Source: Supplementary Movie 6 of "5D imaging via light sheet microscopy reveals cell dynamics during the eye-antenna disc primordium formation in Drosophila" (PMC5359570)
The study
The authors film living Drosophila embryos to follow the cells of the eye-antenna disc primordium (EADP), the precursor of the larval eye-antenna disc. They use reporters for engrailed (en) and for an enhancer of eye gone (CD), and call the en-expressing cells associated with the primordium EECs.

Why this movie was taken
Most of the paper's films are dorsal light sheet views; this one shows the head from the side, by spinning disk confocal, from about stage 12 to stage 15. The embryo co-expresses en>RFP (en-GAL4 driving nuclear H2B-RFP, orange, label "en") and GFP-CAAX (green, label "CAAX", a membrane marker that outlines cells). CD-GFP is not among the markers listed for it. Single panel, anterior to the left. White arrows, where they appear, mark the EECs. The printed clock runs from 0 to 320 min; the frame interval and grid spacing are not stated.

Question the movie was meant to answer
Where and when do the en-expressing cells assigned to the EADP become visible, and how do they relate to other en-expressing areas of the head over time?

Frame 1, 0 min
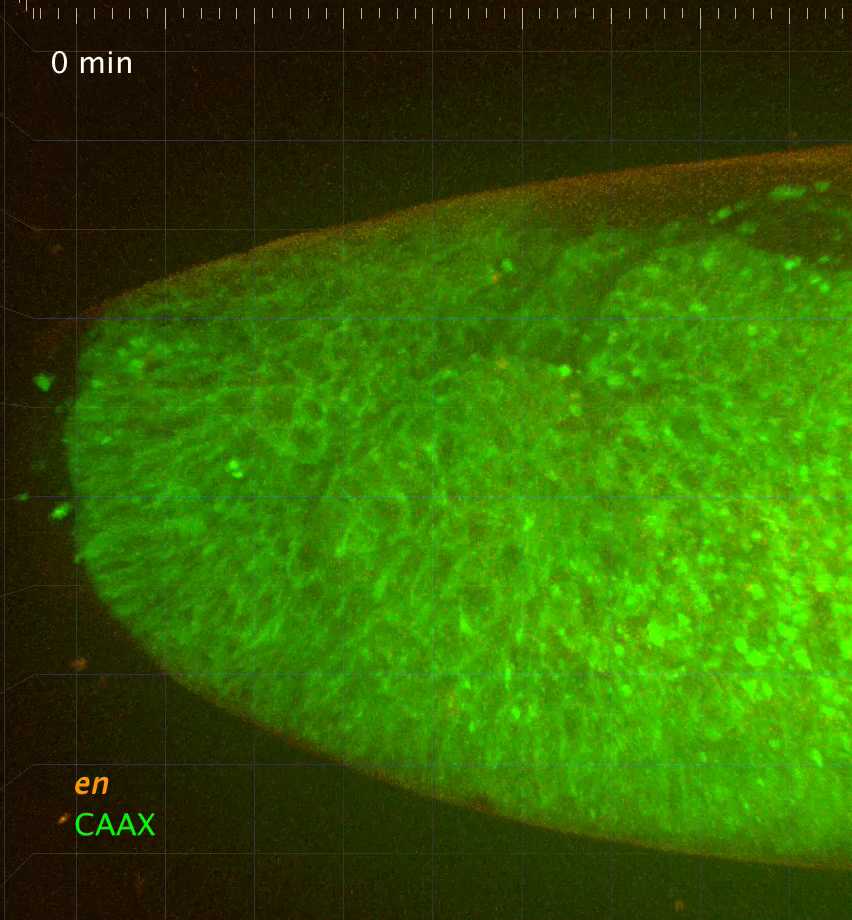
The Drosophila embryonic head is being built from several fused segments, and part of its ectoderm is set aside as the eye-antenna disc primordium, the precursor of most of the adult head capsule, including eye and antenna. From other work, engrailed marks the posterior compartment of each segment and a few smaller head domains, so en-positive cells can serve as segmental landmarks while head involution folds and displaces the tissue. Here GFP-CAAX outlines the cells and en-GAL4 puts H2B-RFP in the nuclei of en cells, to test where and when the EECs appear and which en domain they lie nearest.

At clock 0, around stage 12, the head is a broad, rounded mass that has not visibly involuted. Elongated cell outlines fan inward from the anterior surface, as expected of a columnar epithelium, while rounder profiles lie deeper, possibly neuroblasts. A grooved strip where the optic lobe invaginates separates the dorsal head from the rounded dorsal ridge behind it. The bright bodies farther back may be dying cells or the macrophages engulfing them.

No convincing en>RFP nuclei stand out, and no EECs are marked. Engrailed is normally already on by this stage, so this probably reflects the time GAL4-driven RFP needs to accumulate and mature, rather than absent en-expressing cells.

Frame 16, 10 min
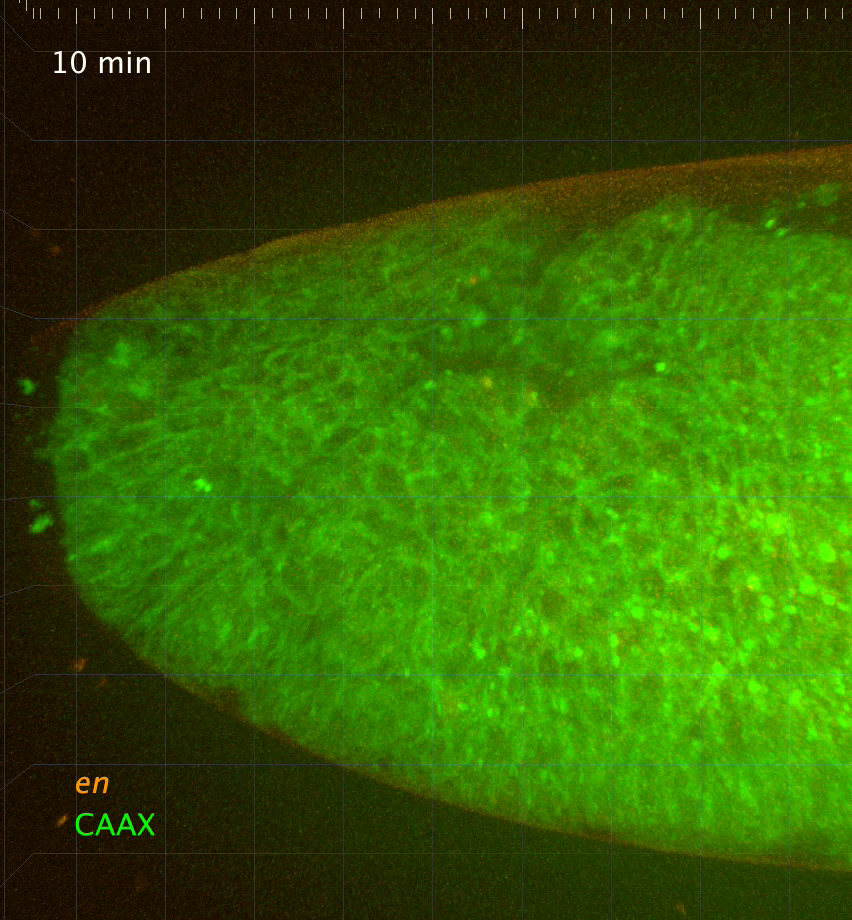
The dorsal ridge is closing up against the optic lobe region. The authors outline the ridge (dr) above the mandibular (mn) and maxillary (mx) segments, with the optic lobe invagination just in front of it. Over 10 min the head shifts slightly forward as a whole, but the ridge's front edge advances more than the tip or the mandibular bud, and the ridge rises dorsally, partly covering the optic lobe tissue. Part of this could be a change in the plane seen.

The ridge is probably carried by coordinated movement and cell shape change in the gnathal ectoderm while the optic lobe placode folds inward; in other work this coincides with late germband retraction. The bright bodies in the ridge have rearranged or gone, as expected of roaming macrophages or cleared dying cells.

A few weak en>RFP specks persist at the dorsal mandibular margin, too faint to call EECs.

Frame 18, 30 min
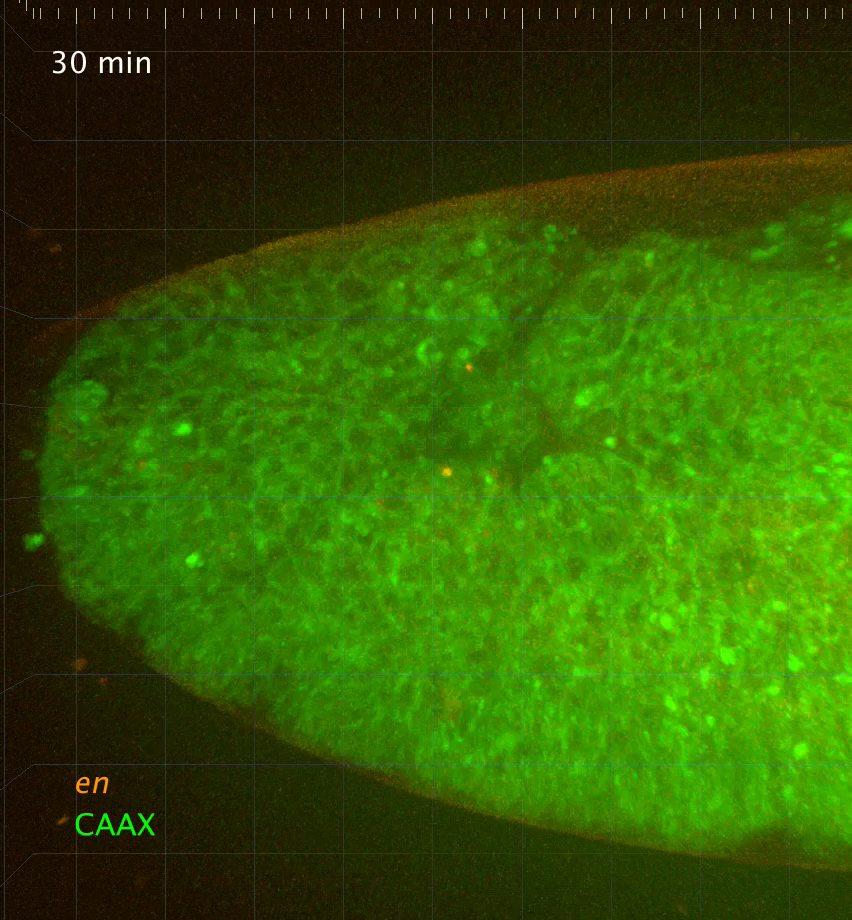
The gnathal segments and dorsal ridge are moving forward against the dorsal head. Tissue around the ridge-mandibular cleft advances several times farther than the anterior head, narrowing the distance between them as the ridge's front edge now borders a narrow, oblique groove. Germband retraction and gnathal cell rearrangement probably drive this, in preparation for head involution.

Almost everything also shifts ventrally together inside an unmoved outer envelope, so the embryo has probably rolled about its long axis. That exposes more dorsal tissue, may explain why the anterior columnar profiles give way to rounder outlines, and makes part of the ridge's earlier apparent rise suspect.

More bright, rounded bodies lie in the dorsal head beside the groove; dying cells or macrophages that have engulfed them are likely, since head cell death is common at these stages, although the new view may simply reveal them.

Two en>RFP spots near the optic lobe-mandibular border are sharper, with weaker signal around them. They are small for nuclei and could be reporter accumulating or debris, so EECs still cannot be assigned.

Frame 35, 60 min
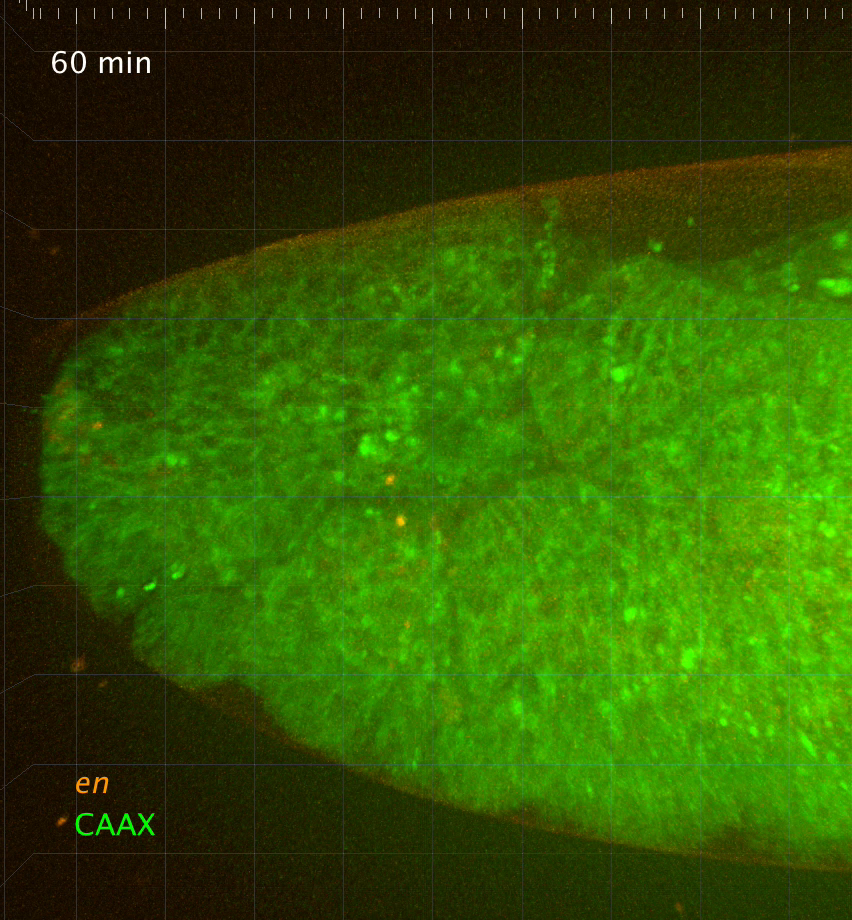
The EADP can now be placed: arrows at 50 min put the EECs in a loose row along the front of the dorsal ridge, dorsal to the mandibular and maxillary segments. Their en>RFP remains faint, and by 60 min only weak specks persist there, so the assignment rests on the authors' annotation. The reporter is probably just accumulating. The two bright spots near the mandibular border lie outside this row and should not be counted as EECs.

The head is also compacting. The dorsal ridge's rounded front edge sharpens against the dorsal head, and the maxillary segment moves forward, narrowing the gap beneath the ridge. The upper spot travels ventrally with neighbouring bright bodies while the lower one keeps its dorsoventral level after 50 min, so optic lobe-side tissue may be converging on the mandibular border, perhaps drawn by invagination, though migrating macrophages carrying debris could do the same. Ventrally, deepening notches separate the antennal region and gnathal buds. Weak en signal also appears near the anterior tip, in or beside the antennal region.

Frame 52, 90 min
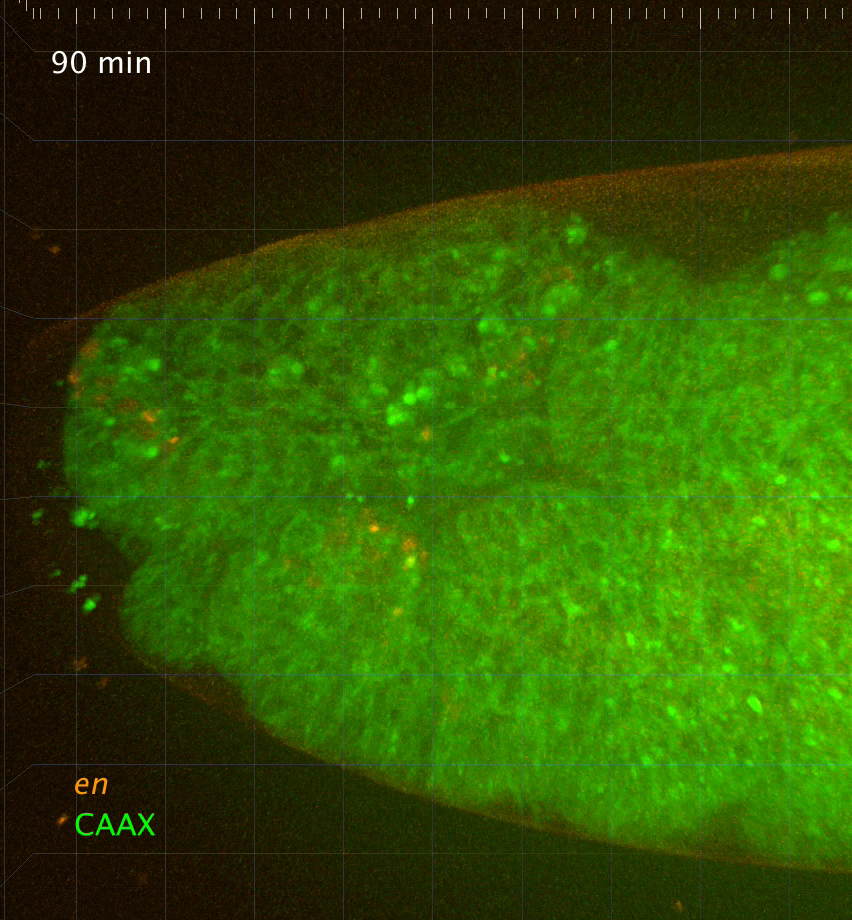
The EECs are now visible as a patch of their own: weak en>RFP nuclei lie obliquely along the front of the dorsal ridge, where the authors outline them at 80 min. Unlabelled tissue separates them from two other brightening en domains, one in the antennal region and one in the posterodorsal mandibular segment. The reporter is probably accumulating in cells already fated, though tissue turning into view could contribute.

The dorsal head is starting to slide past the gnathal segments. The anterior tip and the ridge's front edge both shift backward while the mandibular segment edges forward, deepening the ventral notch, probably as involution begins. My suggestion of convergence on the mandibular border fails: the two bright spots separate, mostly after 80 min, the upper moving back and dorsally with the dorsal head's bright bodies, the lower staying with the mandible. Some rolling may exaggerate this.

Bright bodies now outside the anterior head are probably shed dying cells or debris.

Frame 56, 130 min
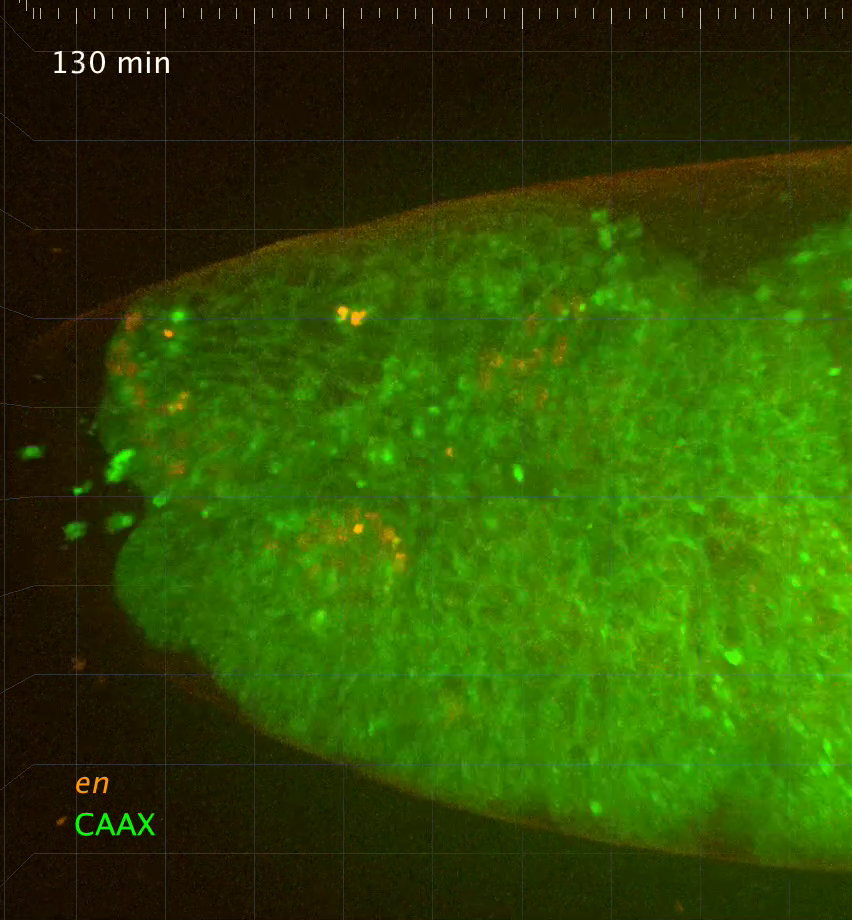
Head involution is progressing: the dorsal anterior head withdraws steadily, carrying the antennal en domain back with it, while the gnathal front stays nearly still, so the notch between them becomes more pronounced. Stretched cell outlines in the dorsal head suggest that its tissue is being reshaped as it moves, although a change in viewed depth could contribute.

The EECs stand out better as a loose group of en>RFP nuclei that stays beside the dorsal ridge. The mandibular nuclei resolve into an arc, and unlabelled tissue still separates the EECs from both other en domains. This fits reporter accumulating in an established group; no stream of cells joins it from either neighbour.

The exception is a compact, brightening en>RFP cluster that leaves the rear of the antennal domain around 100 min and travels back and dorsally, much farther than the surrounding tissue. It is probably macrophages carrying engulfed RFP-positive debris, though migrating en cells remain possible; it has not reached the EECs.

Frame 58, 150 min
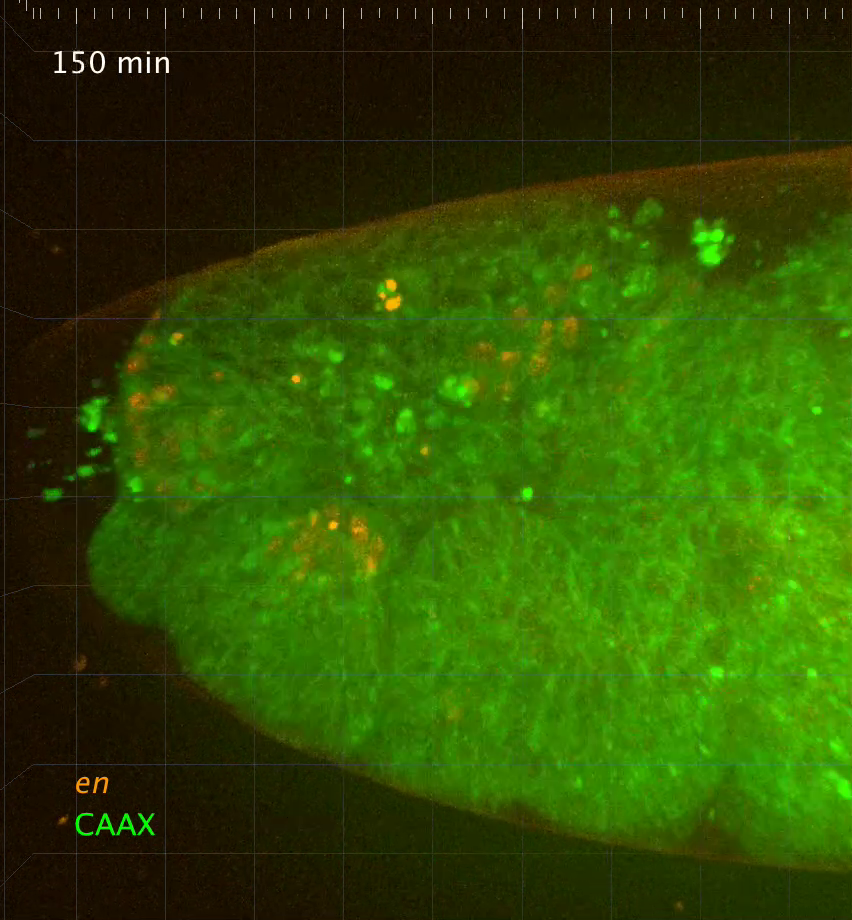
The gnathal segments are now actively moving forward under the retreating dorsal head. Their front and the mandibular en arc advance together, while the antennal region pulls back only slightly, so over this interval gnathal advance contributes more to the sliding of involution than antennal withdrawal. The mandibular arc becomes more compact and brighter, and a furrow sharpens just behind it against the domed maxillary segment, as expected if en marks the posterior mandibular compartment.

The EECs do not follow the mandible: their RFP nuclei, now individually clearer, stay beside the dorsal ridge and shift slightly dorsally. The gap to the mandibular domain widens, which supports a separate group.

The bright RFP cluster keeps travelling back and dorsally but remains short of the EECs. It now looks like several RFP-filled bodies held within a CAAX-outlined cell, strengthening the macrophage reading. Large, lumpy CAAX-bright cells have appeared across the dorsal head and behind the ridge, one bordering the EECs; these are probably also macrophages clearing dying cells.

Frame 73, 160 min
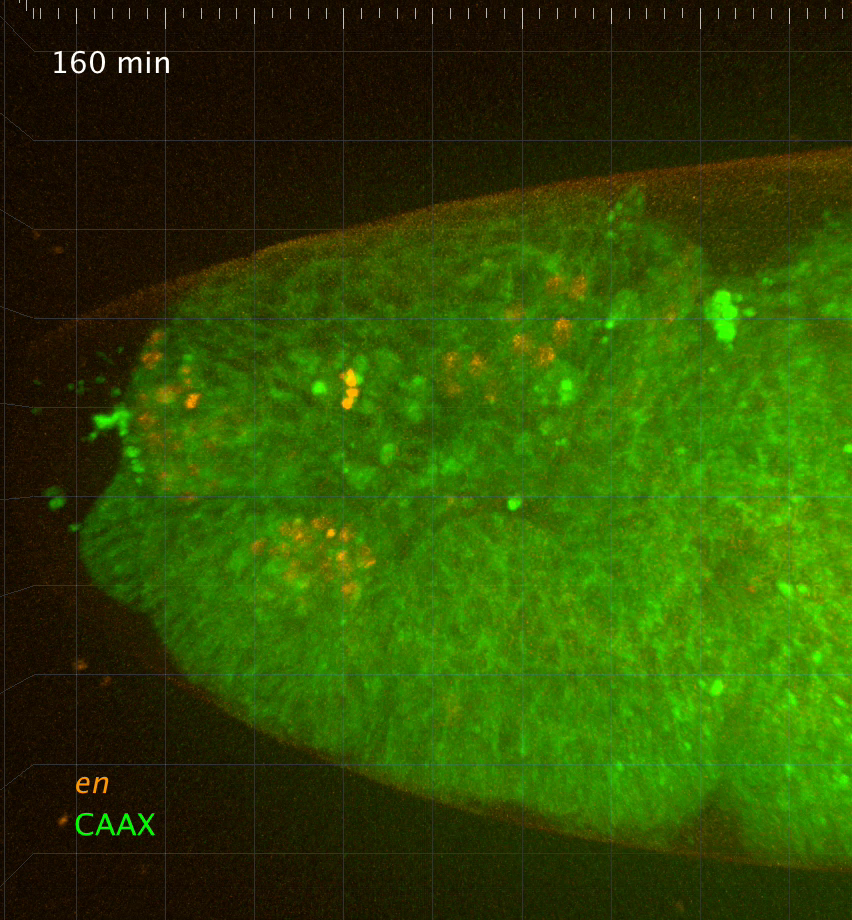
The EECs remain a separate group but are spreading along the front of the dorsal ridge, in the place where the authors outline them at 150 min. The group's lower nuclei move forward while its upper end barely shifts, so the oblique row lengthens. Cell rearrangement or stretching of the dorsal head during involution could do this, as could a small change in focal depth. Involution continues: the mandibular en nuclei advance with the gnathal front as the antennal domain edges back.

The dorsal ridge now fills more of the space at the dorsal margin behind the EECs. A few faint en>RFP spots appear within it, perhaps its own en-expressing cells emerging, though they are still weak.

The bright RFP cluster has reversed, moving forward and ventrally away from the EECs much faster than the surrounding tissue. This favours a wandering macrophage over en cells joining the group. CAAX-bright bodies also rearrange, and the one touching the anterior EECs is no longer evident there.

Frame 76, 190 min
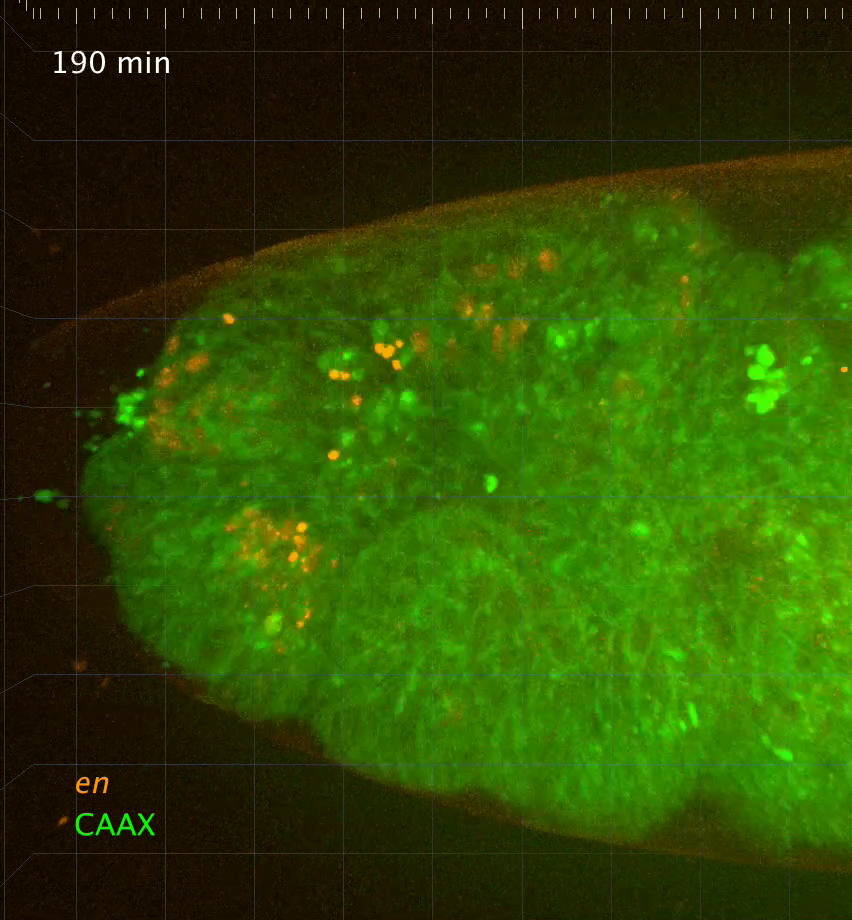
The EECs are now advancing forward and dorsally as a group. Their front nuclei move first, and the upper end catches up mostly after 180 min, so the lengthening I described at 160 min was probably an early phase of this shift. With the antennal en domain moving back, the gap between them narrows, but unlabelled tissue still separates them. The mandibular domain also moves forward, stretching ventrally, and a ventral groove sharpens between mandibular and maxillary segments. Involution probably drives these opposing movements, with cell shape change or slight rolling adding to the dorsal shift.

Behind the EECs, the ridge's faint en spots align into a short stripe, supporting a separate ridge domain whose reporter is accumulating.

The bright RFP cluster breaks into scattered bodies, some again moving back until they nearly touch the front EECs. Another leaves the antennal domain. They are smaller and brighter than EEC nuclei and lie near CAAX-bright cells, favouring macrophage-carried debris over recruitment.

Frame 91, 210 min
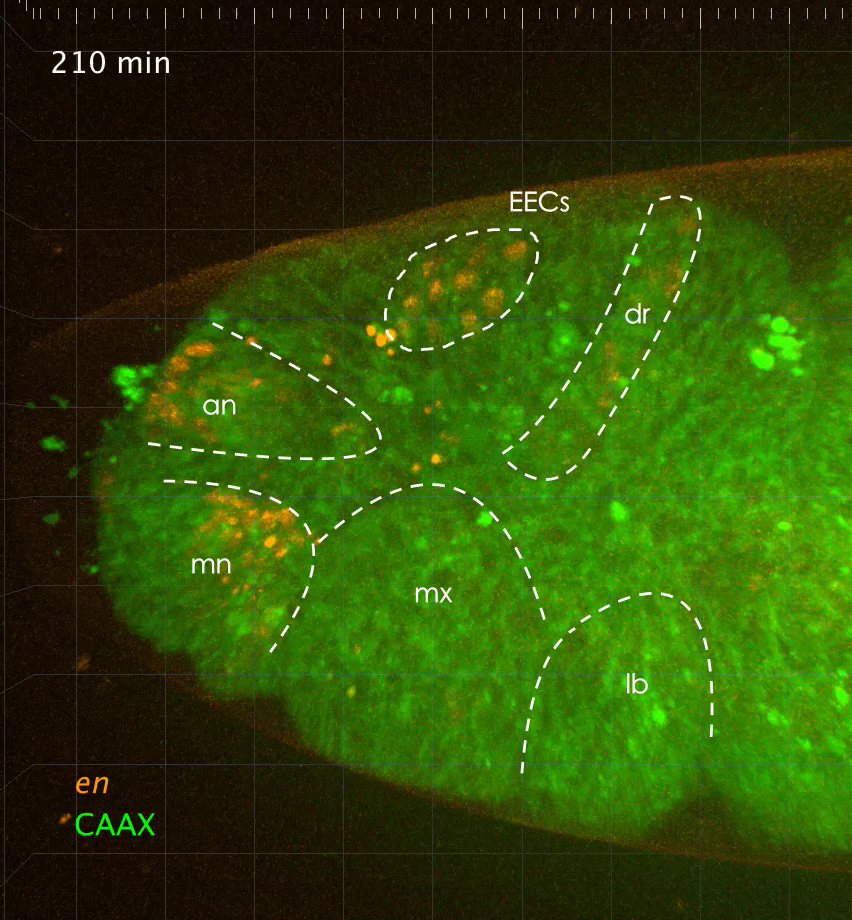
The EECs are moving forward together over the dorsal head, leaving the dorsal ridge en stripe behind. Their nuclei have brightened and sit in a compact, several-nuclei-wide patch rather than an oblique row, and the gap behind them widens slightly. Unlabelled tissue still separates them from the antennal and mandibular domains. With no en-positive bridge, ongoing cell rearrangement during involution is a better explanation than recruitment, though a changed viewing depth may alter the patch's apparent shape.

The ridge's own en cells now form a broken oblique stripe running from the dorsal margin toward the maxillary segment, matching the authors' outline. This strengthens the case for a separate, late-appearing domain, most likely as RFP accumulates.

The mandibular domain, maxillary dome and the groove between them shift forward and dorsally, while the head tip draws back slightly, continuing involution. The maxillary segment and newly outlined labial segment show no comparably strong en stripe here. Bright RFP bodies still touch the EECs' front edge, but remain distinct from their rounder, dimmer nuclei.

